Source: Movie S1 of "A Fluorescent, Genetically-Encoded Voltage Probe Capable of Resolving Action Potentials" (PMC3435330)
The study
The authors built 90 fusions of the voltage-sensing part (S1–S4) of the Ciona intestinalis voltage-sensitive phosphatase with circularly permuted EGFP, and tested them as fluorescent membrane-voltage probes in HEK293 cells; one, ElectricPk, was also tested in cultured mouse hippocampal neurons.

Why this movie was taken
It is part of the neuron test. A pyramidal neuron expressing ElectricPk was patch clamped at the soma and action potentials were evoked by brief (2 ms) current injections. Widefield fluorescence was recorded at 2000 frames per second. The data are an average of 43 action potentials aligned to the electrode-recorded peak, filtered in time and space. Colours over the grey image are scaled in each pixel: blue most hyperpolarized, yellow half-way, red most depolarized; they are not raw brightness. The inset has a colour bar and two traces with moving markers; which trace is optical and which electrical is not stated, nor which cell body is patched. Scale bars 10 µm and 10 ms; playback is slowed.

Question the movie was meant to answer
Does the probe signal change around an action potential, where in the imaged cell, and with what time course?

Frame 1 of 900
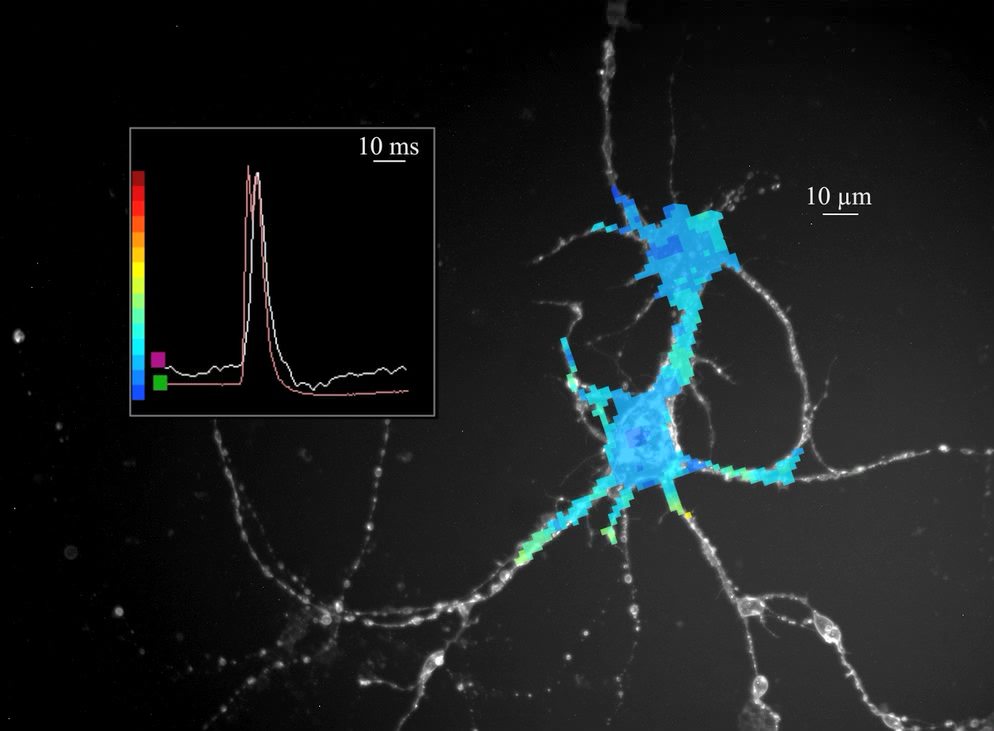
Cultured hippocampal neurons are at rest here, just before an evoked action potential. Two cell bodies joined by a thick process lie in the mapped region along with the nearest stretches of several neurites; thinner, often beaded neurites run beyond it, and which soma is patched is not stated.

In a pyramidal neuron, a brief somatic current depolarizes the membrane to threshold. Voltage-gated sodium channels then drive the upstroke, and their inactivation plus potassium channel opening repolarizes the cell within milliseconds. ElectricPk should follow this because depolarization moves the charged S4 helix of its phosphatase-derived sensor, straining the attached cpEGFP and altering its fluorescence. The test is whether that rearrangement keeps pace with a spike, and in which parts of the cell.

Both time markers sit on the pre-spike baseline, and most of both somata and the linking process lie near the hyperpolarized end of the scale. A few neurite tips read closer to half-way, probably noise in thin processes, because each pixel is scaled to its own range. Of the two plotted traces, the smooth one, drawn with two close peaks about 2.5 ms apart, is probably the electrode. The noisier one has a single peak just after the second of these and decays more slowly, so it is probably the optical signal.

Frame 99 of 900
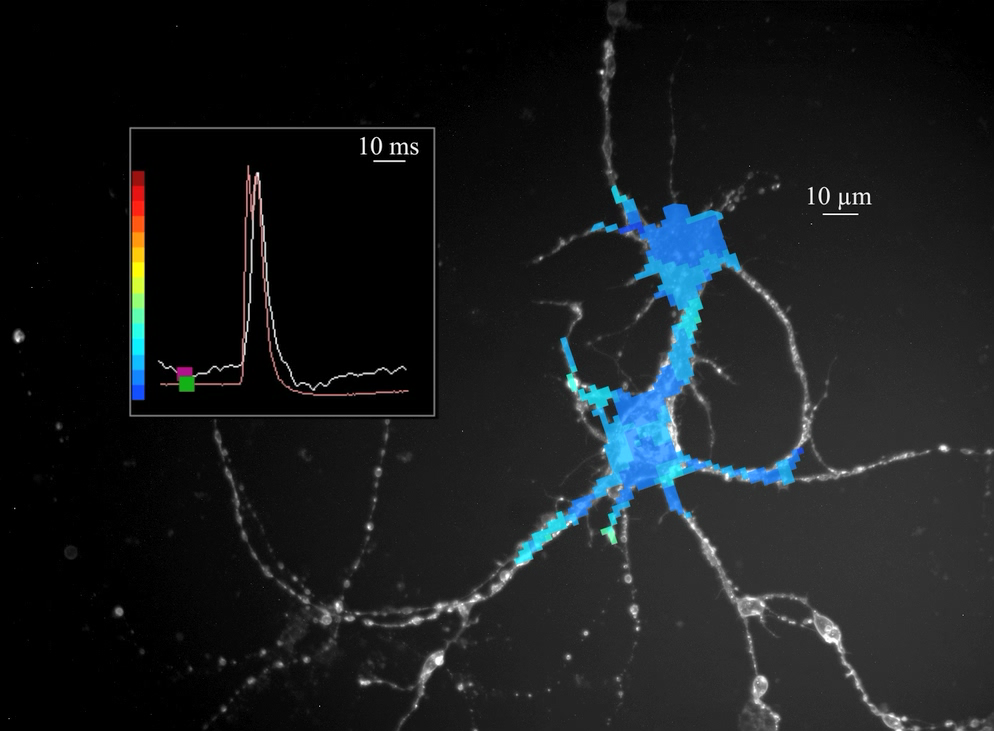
The neuron is still at rest: over about 8 ms its membrane voltage stays flat on the smooth, probably electrical, trace. The first electrical deflection on the plotted trace is still roughly 16 ms away, so neither the brief current pulse nor sodium-channel opening appears to have begun.

The probable ElectricPk trace nevertheless sags slightly, and both somata and much of the linking process settle a little closer to the hyperpolarized end. With no matching electrical change, this is probably not hyperpolarization but slow optical drift, such as residual bleaching correction, or an edge effect of the time filter. It sets the size of signal that should not be read as voltage: about 7% of the optical spike response.

The neurite below the lower soma, whose tip had read near half-way, has dropped to baseline, while another tip flickered up and back. Such uncoordinated changes support the earlier reading of noise in thin processes, which contain little probe-bearing membrane per pixel, rather than local dendritic depolarization.

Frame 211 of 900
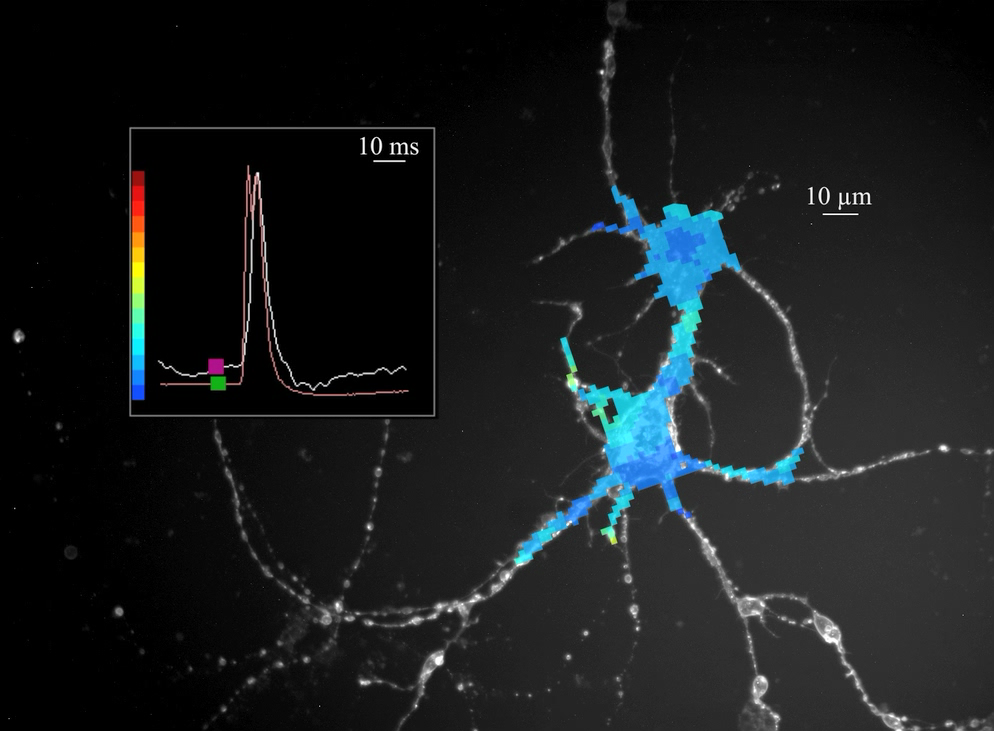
The neuron is still at rest: another 10 ms pass with the smooth, probably electrical trace flat, leaving roughly 7 ms before its first deflection. The evoked depolarization has not visibly begun.

The probable ElectricPk trace nevertheless creeps up, reversing its earlier sag. This makes simple one-way bleaching a poorer explanation than slow optical fluctuation or the time filter. Late in the interval, the side of the lower soma facing the linking process and its adjoining thin neurites moves part-way up the scale, while the opposite side and the upper soma stay near the hyperpolarized end.

A soma is electrically compact, so its two halves could hardly differ in voltage for milliseconds. Spontaneous synaptic input is also unlikely, because its timing would vary across the 43 averaged spikes. This patch is therefore probably noise that the spatial filter has spread across neighbouring pixels. A genuine spike response should exceed it and involve the whole soma together.

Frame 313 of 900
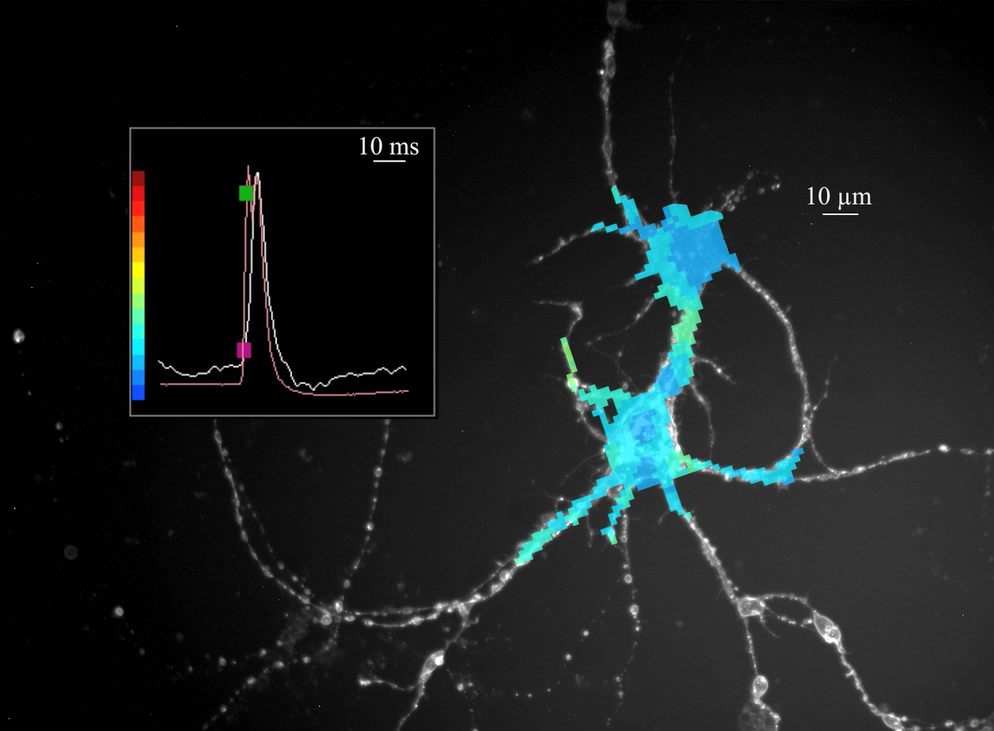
The neuron is now receiving its current step and is probably charging toward threshold. Within about 1.5 ms the smooth trace climbs from its foot to nearly nine-tenths of its full height. When one pipette both injects and records, the current adds a voltage drop across the electrode to the membrane's own charging (PMC3482664), so much of this jump is probably pipette voltage. A sodium-driven upstroke with a slow probe would be the alternative.

ElectricPk, which senses only the membrane, has barely responded. The noisier trace has covered about a tenth of its rise, and the mapped membrane is still in the lower part of the scale. That is consistent with passive depolarization, although a delay in S4 movement and cpEGFP rearrangement, and the time filter, would also hold it down. The mismatch with the smooth trace strengthens the identification of the noisier one as optical.

The lower soma, much of the linking process and several neurites now shift upward together, unlike the earlier patch on the lower soma, which faded within 2 ms and so was probably noise. Most of the upper soma has risen less; with a signal this small, that does not establish delayed spread or which cell was patched.

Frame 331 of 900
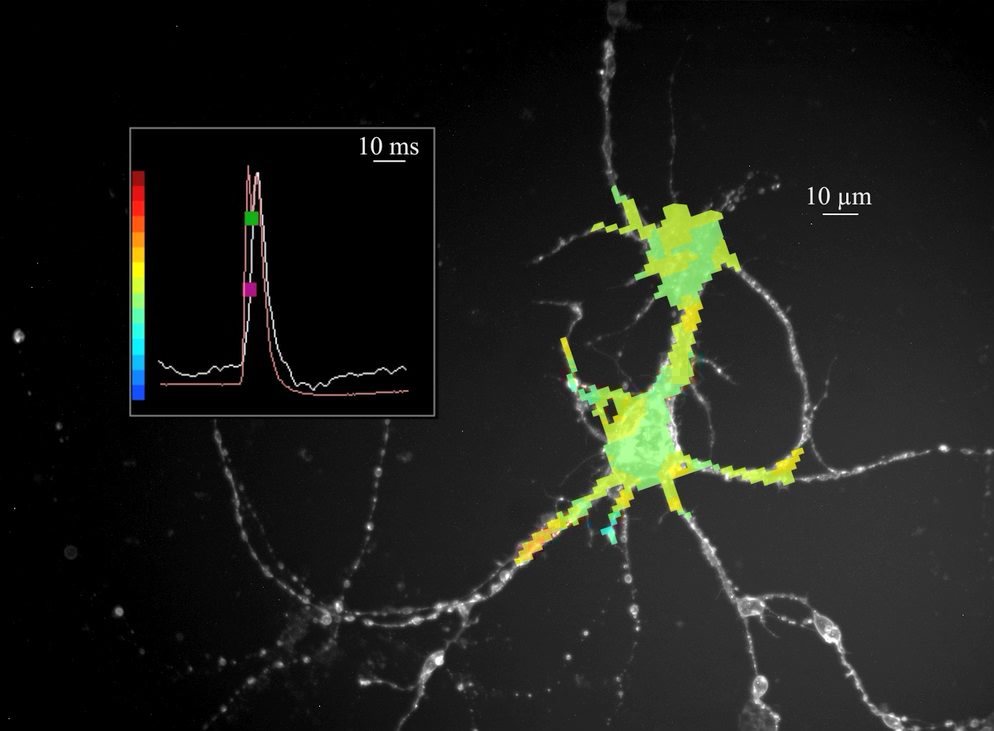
The current step probably ends here and the neuron's own spike takes over. Over about 1.5 ms the smooth, probably electrical trace tops out and drops to about 78% of spike height, while the likely ElectricPk trace climbs from about 10% to 40% of its rise. The electrode reaches this first maximum about 2 ms after its foot, the length of the injected step. The drop is therefore probably loss of the pipette's voltage, not repolarization.

The probe's behaviour supports this: its gain grows with each 0.5 ms sample, from about 7% to 10% to 14%, as expected if the membrane keeps depolarizing while sodium channels begin to open regeneratively. Sensors still catching up with an already falling voltage would more likely slow down. The electrode trace alone cannot separate the two.

Both somata, the linking process and most mapped neurites now reach near half-way together, far beyond the pre-spike drift. The upper soma has caught up, so its earlier lag is weak evidence for delayed spread. Shared electrical continuity or coupling could explain this synchrony, but scattered light could too, since per-pixel scaling hides amplitude. The neurite tip running ahead and the short one lagging are probably noise, not local voltage differences.

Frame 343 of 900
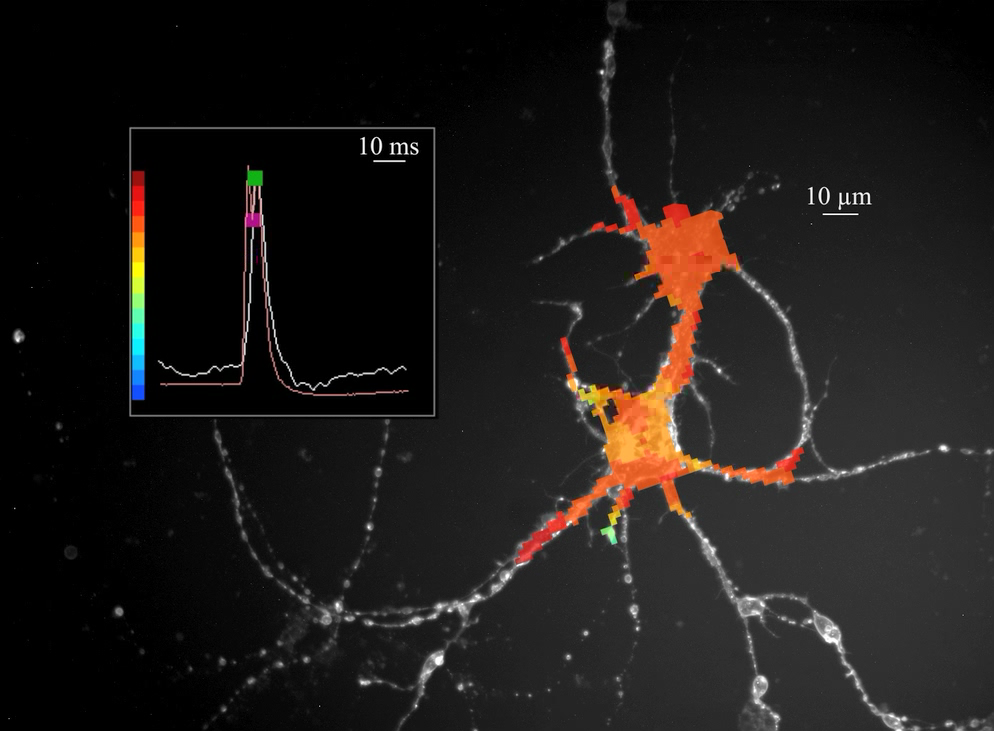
The neuron is now climbing to the peak of its action potential, probably driven by open sodium channels with no injected current left. Over about 1 ms the smooth, probably electrical trace turns back up, from about 78% to 97% of full height, while ElectricPk moves from about 40% to 77% of its rise, its steepest stretch.

Electrode and probe now rise together. This fits the view that the first electrode peak was largely pipette voltage, which does not move S4. The probe's true lag should then be judged against this second rise and is probably much shorter than the 3 ms or so that the first peak would suggest.

Both somata, the linking process and most mapped neurites now approach the depolarized end together. The lower soma's centre trails the upper soma, reversing the earlier order, so neither difference supports directional spread. The short neurite below it still lags, probably from weak signal.

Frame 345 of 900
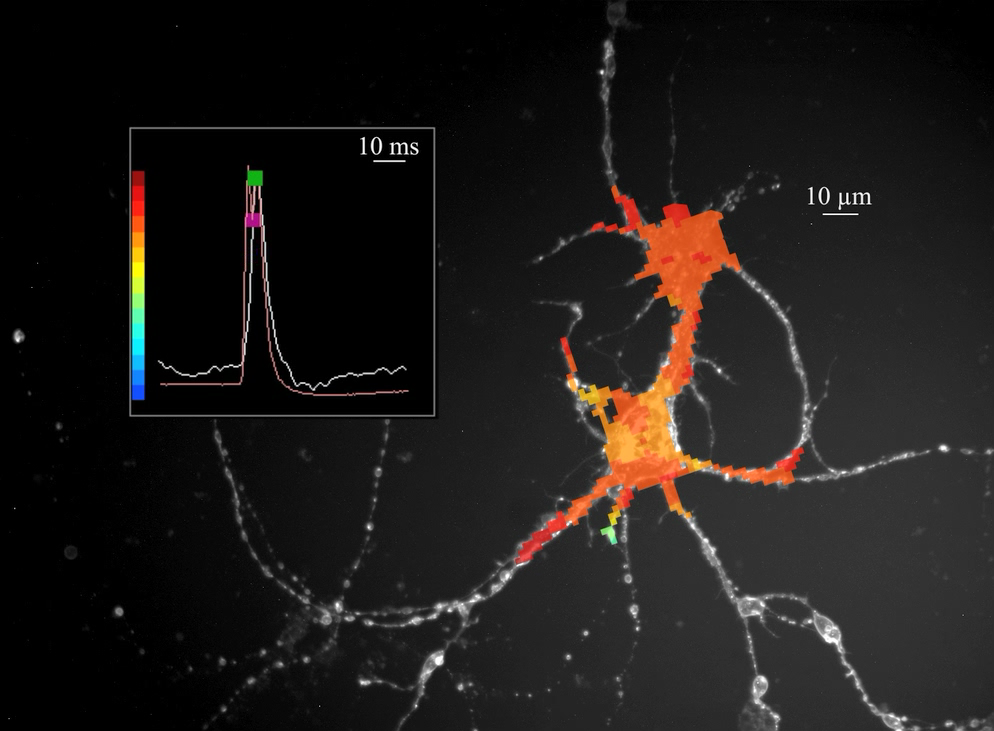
The neuron does not visibly change state here. Both trace markers stay where they were, with the probable electrode trace near its peak and ElectricPk about three-quarters of the way up its rise. At 2000 samples per second each measurement lasts 0.5 ms and is held for several movie frames, so this is probably the same sample shown again. The slight sharpening of the map in the upper soma and at the upper edge of the lower soma is image compression settling, not membrane voltage moving.

The lower soma's centre still trails its rim, the linking process and the upper soma, so that difference belongs to the sample itself. It still does not show a voltage gradient: a soma is nearly isopotential, and each pixel is scaled to its own range. Noise, or a different mix of surface and internal probe signal, is a likelier cause.

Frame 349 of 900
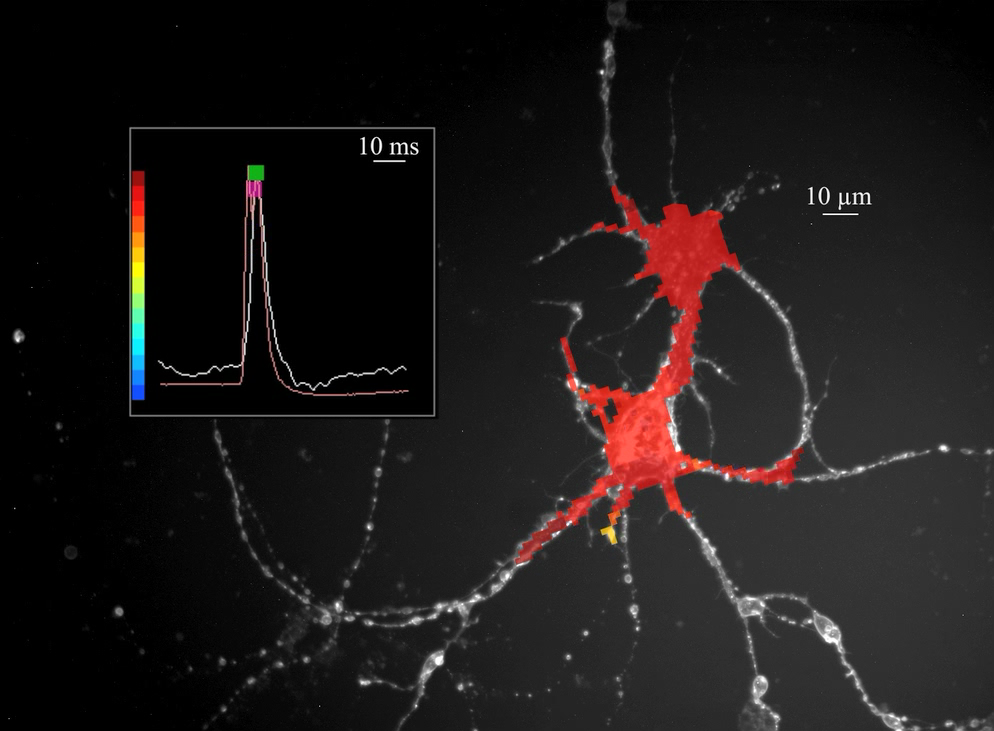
The neuron reaches the crest of its action potential, and ElectricPk is nearly there too. In probably a single 0.5 ms sample, the likely electrode trace gains only its last few percent, as expected when inactivating sodium channels and opening potassium channels bring net current close to zero. The likely optical trace climbs from about three-quarters to roughly 90% of its rise. ElectricPk is still rising while voltage flattens, so it probably trails by around a millisecond or less, consistent with S4 movement and cpEGFP rearrangement taking a little longer than the voltage change; the time filter blurs the exact figure.

Both somata, the linking process and nearly all mapped neurites now lie near their depolarized extremes. The lower soma's centre has largely caught up, supporting noise or mixed probe signal rather than a voltage gradient. The short neurite's tip has risen past half-way, so it responds in the same direction, but weak signal leaves its timing unreliable. Per-pixel scaling means this uniformity shows shared timing, not equal spike size.

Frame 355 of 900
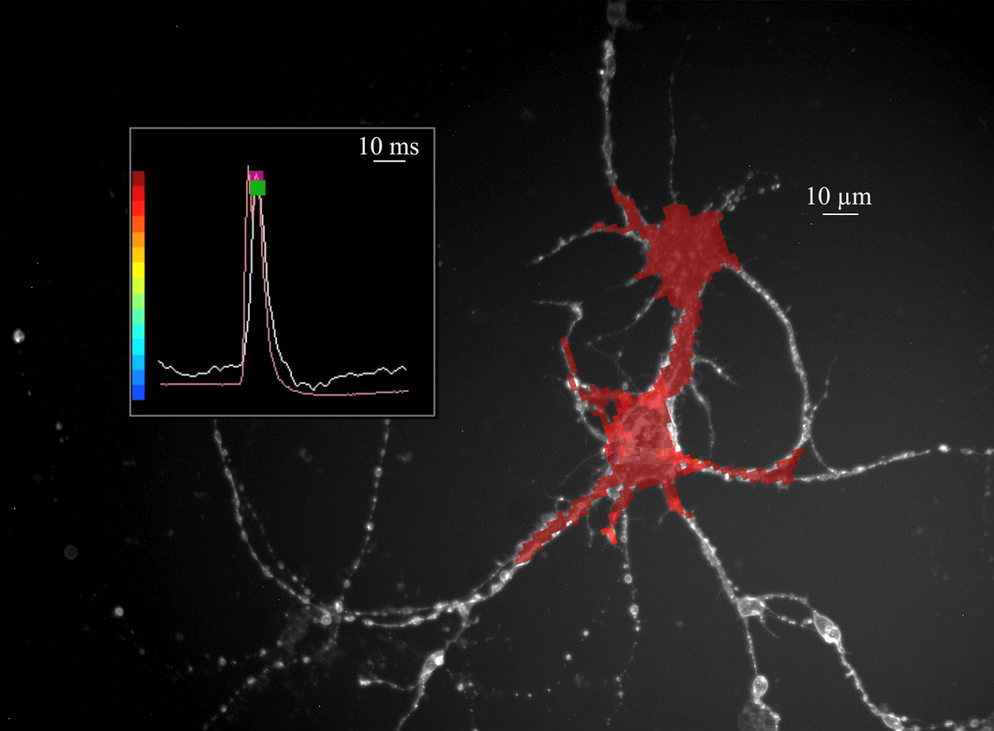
The neuron has just passed its action potential peak and begun to repolarize, while ElectricPk reaches its own maximum. In probably one 0.5 ms sample, the likely electrode trace falls to about 93% of its height, as expected once sodium channel inactivation and potassium channel opening make net current outward. The likely optical trace gains its last tenth. ElectricPk thus crests about one sample after the voltage, probably because S4 and cpEGFP are still settling toward a membrane that remains strongly depolarized; sampling and the time filter leave the exact lag uncertain.

The upper soma, linking process and most mapped neurites now reach the top of their ranges together, so the probe reports the spike in neurites as well as somata. The short neurite's tip has also joined, which makes its earlier lag look like weak signal rather than failed invasion by the spike. Patches of the lower soma sit just below maximum, too small a difference to indicate a voltage gradient.

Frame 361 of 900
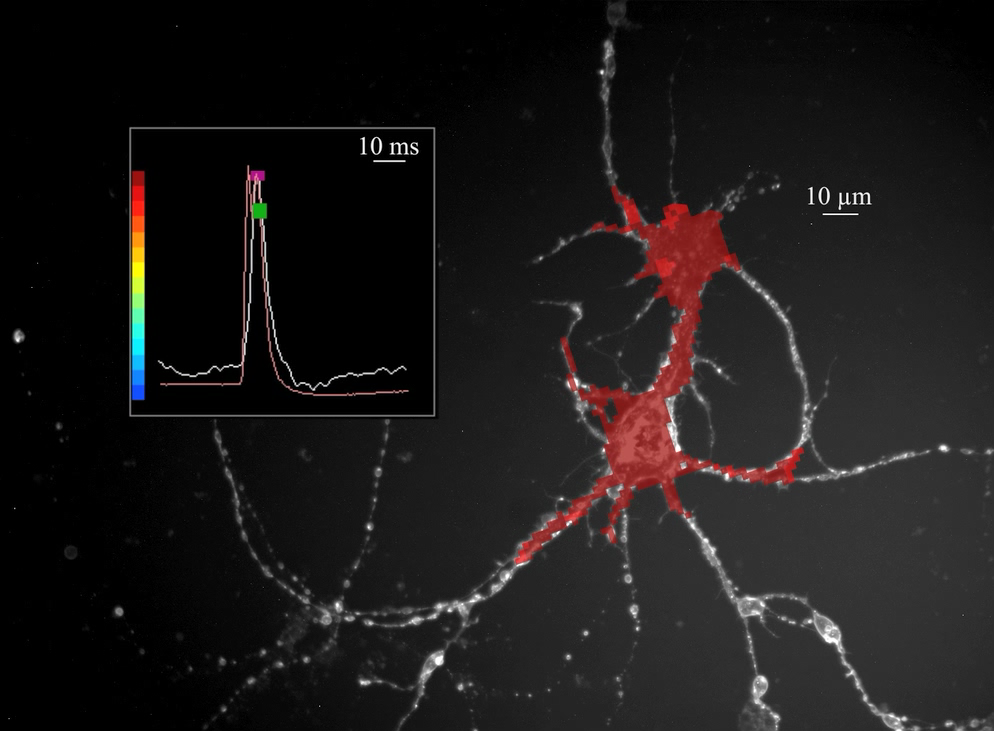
The neuron is repolarizing while ElectricPk holds at its maximum. In probably one 0.5 ms sample the likely electrode trace falls from about 93% to 83% of its height, a steeper drop than the one before, as expected when outward potassium current increasingly outweighs the inactivating sodium current. The likely optical trace stays level at its crest. Sensors switching toward the depolarized state are probably now balanced by those switching back, because the membrane is still far above rest and S4 and cpEGFP follow it with a short delay; the time filter would also round the crest.

The whole lower soma and the short neurite below it now reach the top of their ranges, while small patches of the upper soma and parts of several neurites have slipped just below theirs. This one-sample stagger could suggest that the lower cell peaks later, but its centre lagged while its rim had led, and the declines are scattered. Noise around a flat crest is therefore likelier than conduction between the cells.

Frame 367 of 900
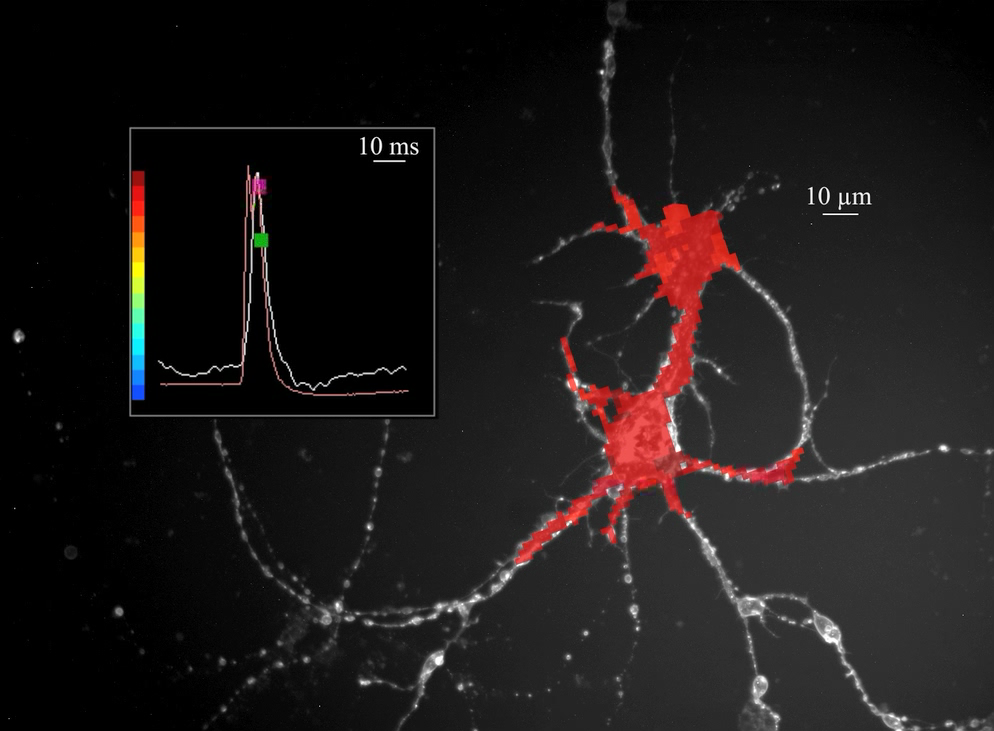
The neuron's repolarization is accelerating, and ElectricPk now starts to follow it down. In probably one 0.5 ms sample, the likely electrode trace drops from about 83% to 69% of its height, the steepest fall since the peak, as expected when potassium current increasingly outweighs the inactivating sodium current. The likely optical trace leaves its crest and loses only about 6%, a level the voltage passed roughly two samples earlier. S4 helices are therefore probably returning, and cpEGFP relaxing, about 1 ms behind the membrane, slightly later than at the crest, though the time filter could contribute.

Both somata, the linking process and nearly all mapped neurites step down together, so the probe begins reversing throughout the imaged region. Parts of the upper soma fall furthest, extending the patches seen one sample earlier. That makes a small lead over the lower soma harder to dismiss, but the difference is about one colour step, and noisy peaks in the per-pixel scaling could produce it.

